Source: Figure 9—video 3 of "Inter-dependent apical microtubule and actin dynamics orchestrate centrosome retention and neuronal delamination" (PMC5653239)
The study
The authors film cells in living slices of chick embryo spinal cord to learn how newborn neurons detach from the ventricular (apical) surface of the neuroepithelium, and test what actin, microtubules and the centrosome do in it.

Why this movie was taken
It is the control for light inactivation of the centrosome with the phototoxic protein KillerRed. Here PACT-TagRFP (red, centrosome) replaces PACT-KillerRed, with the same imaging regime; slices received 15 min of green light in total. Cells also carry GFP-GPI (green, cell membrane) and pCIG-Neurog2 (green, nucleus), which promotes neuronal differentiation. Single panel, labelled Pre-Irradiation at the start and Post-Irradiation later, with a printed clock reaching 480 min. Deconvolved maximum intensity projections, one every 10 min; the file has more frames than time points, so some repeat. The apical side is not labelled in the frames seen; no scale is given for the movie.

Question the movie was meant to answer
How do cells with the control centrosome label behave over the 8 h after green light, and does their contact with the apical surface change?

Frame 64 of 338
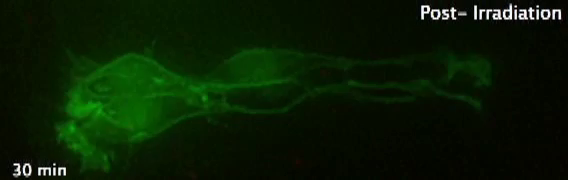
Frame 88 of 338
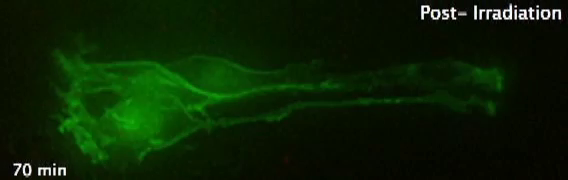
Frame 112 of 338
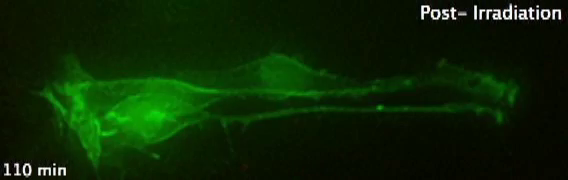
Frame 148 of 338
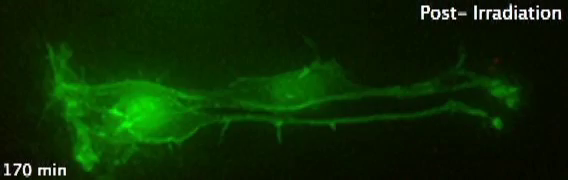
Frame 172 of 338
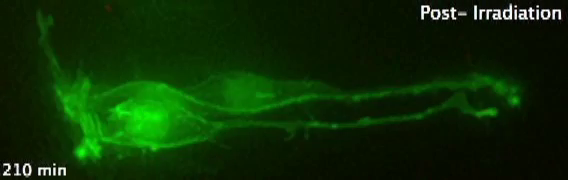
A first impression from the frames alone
The second withdrawal may reverse an earlier extension rather than follow an abscission. Frames: the bright part of this process ends near mid-wall at 30-60 min and reaches progressively farther apically at 100, 130, 170 and 210 min. It comes near the apical surface by about 260 min, then draws back from about 320 to 480 min past its starting level. The faint process beside it stays in place. Inference: the cell may have lacked a robust apical contact at the start, sent a process along its neighbour to the ventricle and retracted it. The notes count it as a probable abscission. Progressive filling of a thin pre-existing process as GFP rises would look similar.

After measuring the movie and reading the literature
Withdrawing neuron probably shed its tip first
One young neuron's bright arm seems to grow to the inner surface and then pull back, but a third faint strand already lay beyond its bright end and a compact fragment stayed behind, so ordinary tip-shedding of an existing arm fits better, although one shared colour leaves the point unproven.

Newborn neurons in the chick spinal cord detach by pinching off the tip of their apical process and withdrawing the rest. The first reader proposed that one withdrawal in this control movie reverses an earlier outgrowth instead. The deciding tests, separate cell colours and a junction marker, cannot be run on this movie, so what follows is a weighing of evidence on one cell.

The visible course is partly as described. The bright stretch ends near mid-wall at 30-60 min and reaches farther apically over the next two hours. Brightening relative to the lower process proceeds from proximal to distal and reaches the distal window at about 180 min. From about 320 min a clear front moves basally, leaving a faint neighbour.

The bright end is not shown to be the process end. A third strand lies beyond it in 6/7 columns at 0 min and 7/7 at 30 and 60 min, against 3/128 false detections in a two-strand control. It is patchy: 0/7 at 20 min and 1/7 at 40 min in that window, and never resolved from cell to foot at one time. The detector merges touching strands, so the gaps do not prove absence. Before irradiation 5 of 6 strong red puncta are apical and none is at the basal somata, though they cannot be assigned to cells. The lower process, apical throughout, doubles in brightness. My inference is that a dim existing strand brightened and shifted onto the mid-wall process. Filling alone does not explain the apically moving relative brightness.

The proposed refuting evidence is mostly present. Between 240 and 260 min the upper foot resolves into a process tip and a compact body with a deep dip between them; the body stays apical to 480 min and resembles the one shed by the lower cell. The tip then stays near the surface for about 50 min before withdrawing, which may make shedding and withdrawal look unrelated in sparse stills. Ownership is unproven: a thread joins the body to the mid-wall foot at 270-290 min, and no convincing centrosome appears at the upper tip.

Figure 9D marks this event as abscission, with a particle at 4 h 10, and counts two of three cells. None of three testable movies shows growth before withdrawal. Endfoot regeneration is known from early mouse cortex, but not at neurogenic stages. I put outgrowth at about 12% and the paper's own reading, abscission of an existing process, at about 80%.

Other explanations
1. Outgrowth along the neighbour, then plain retraction, as the first reader wrote (about 5%). For: bright part and relative brightness advance apically; withdrawal ends basal to the start; third strand missing at 20 and 40 min. Against: third strand at 0, 30 and 60 min, apical red puncta, compact body left behind, 0 of 3 testable movies.
2. Outgrowth to the surface, then real abscission (about 7%). For: reconciles the advance with the shed body. Against: same evidence for an earlier strand.
3. Pre-existing process, but the shed body is the mid-wall cell's, so the upper cell pulled back without shedding (about 8%). For: thread at 270-290 min; no centrosome seen at the upper tip. Against: the mid-wall process keeps its own dot and stays extended; the body resembles the lower cell's in size.
4. Compression or focus alone. Explains the crispness of some early ends (16-px edges); cannot explain a withdrawal front and a body followed for over 2 h.

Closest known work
PMC5653239 (source, opened, passages): nearest result. Same cell, scored as abscission with particle. What is left beyond it: only a note that the process looks faint distally in the first two hours, with no established biology.
PMC7252506 (opened, passages): chick neural tube, same abscission-then-retraction sequence with GFP-GPI; no prior growth in the passages read.
PMC7892903 (review, opened, passages): cites Fujita et al. 2020 (not opened) for endfoot regeneration by detached cells in early mouse cortex, not observed at neurogenic stages. Nearest precedent for outgrowth, but other species and cell state.
PMC8995095 (opened, passages): chick endfoot lateral protrusions that extend along each other and retract; relevant to the thin threads, not to a long regrowing process.

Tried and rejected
Automatic tracing of the lower process jumped to the upper strand or failed at several time points (e.g. 0, 120, 200, 210, 290, 300, 320 min), so early conclusions use ridge counts. The front finder misfired before 260 min and at 320, 350 and from 430 min; those values were dropped and late positions judged by eye. Following the bodies backwards merges with the feet, so gives no ownership. A masked path from the bright end to the foot was not run: it would follow the lower process whatever the truth. Red at the upper tip as a centrosome mark: inconclusive. In Fig 9 video 2 one window rose from 46 to 94 then fell to 57, so steady GFP filling is not general.

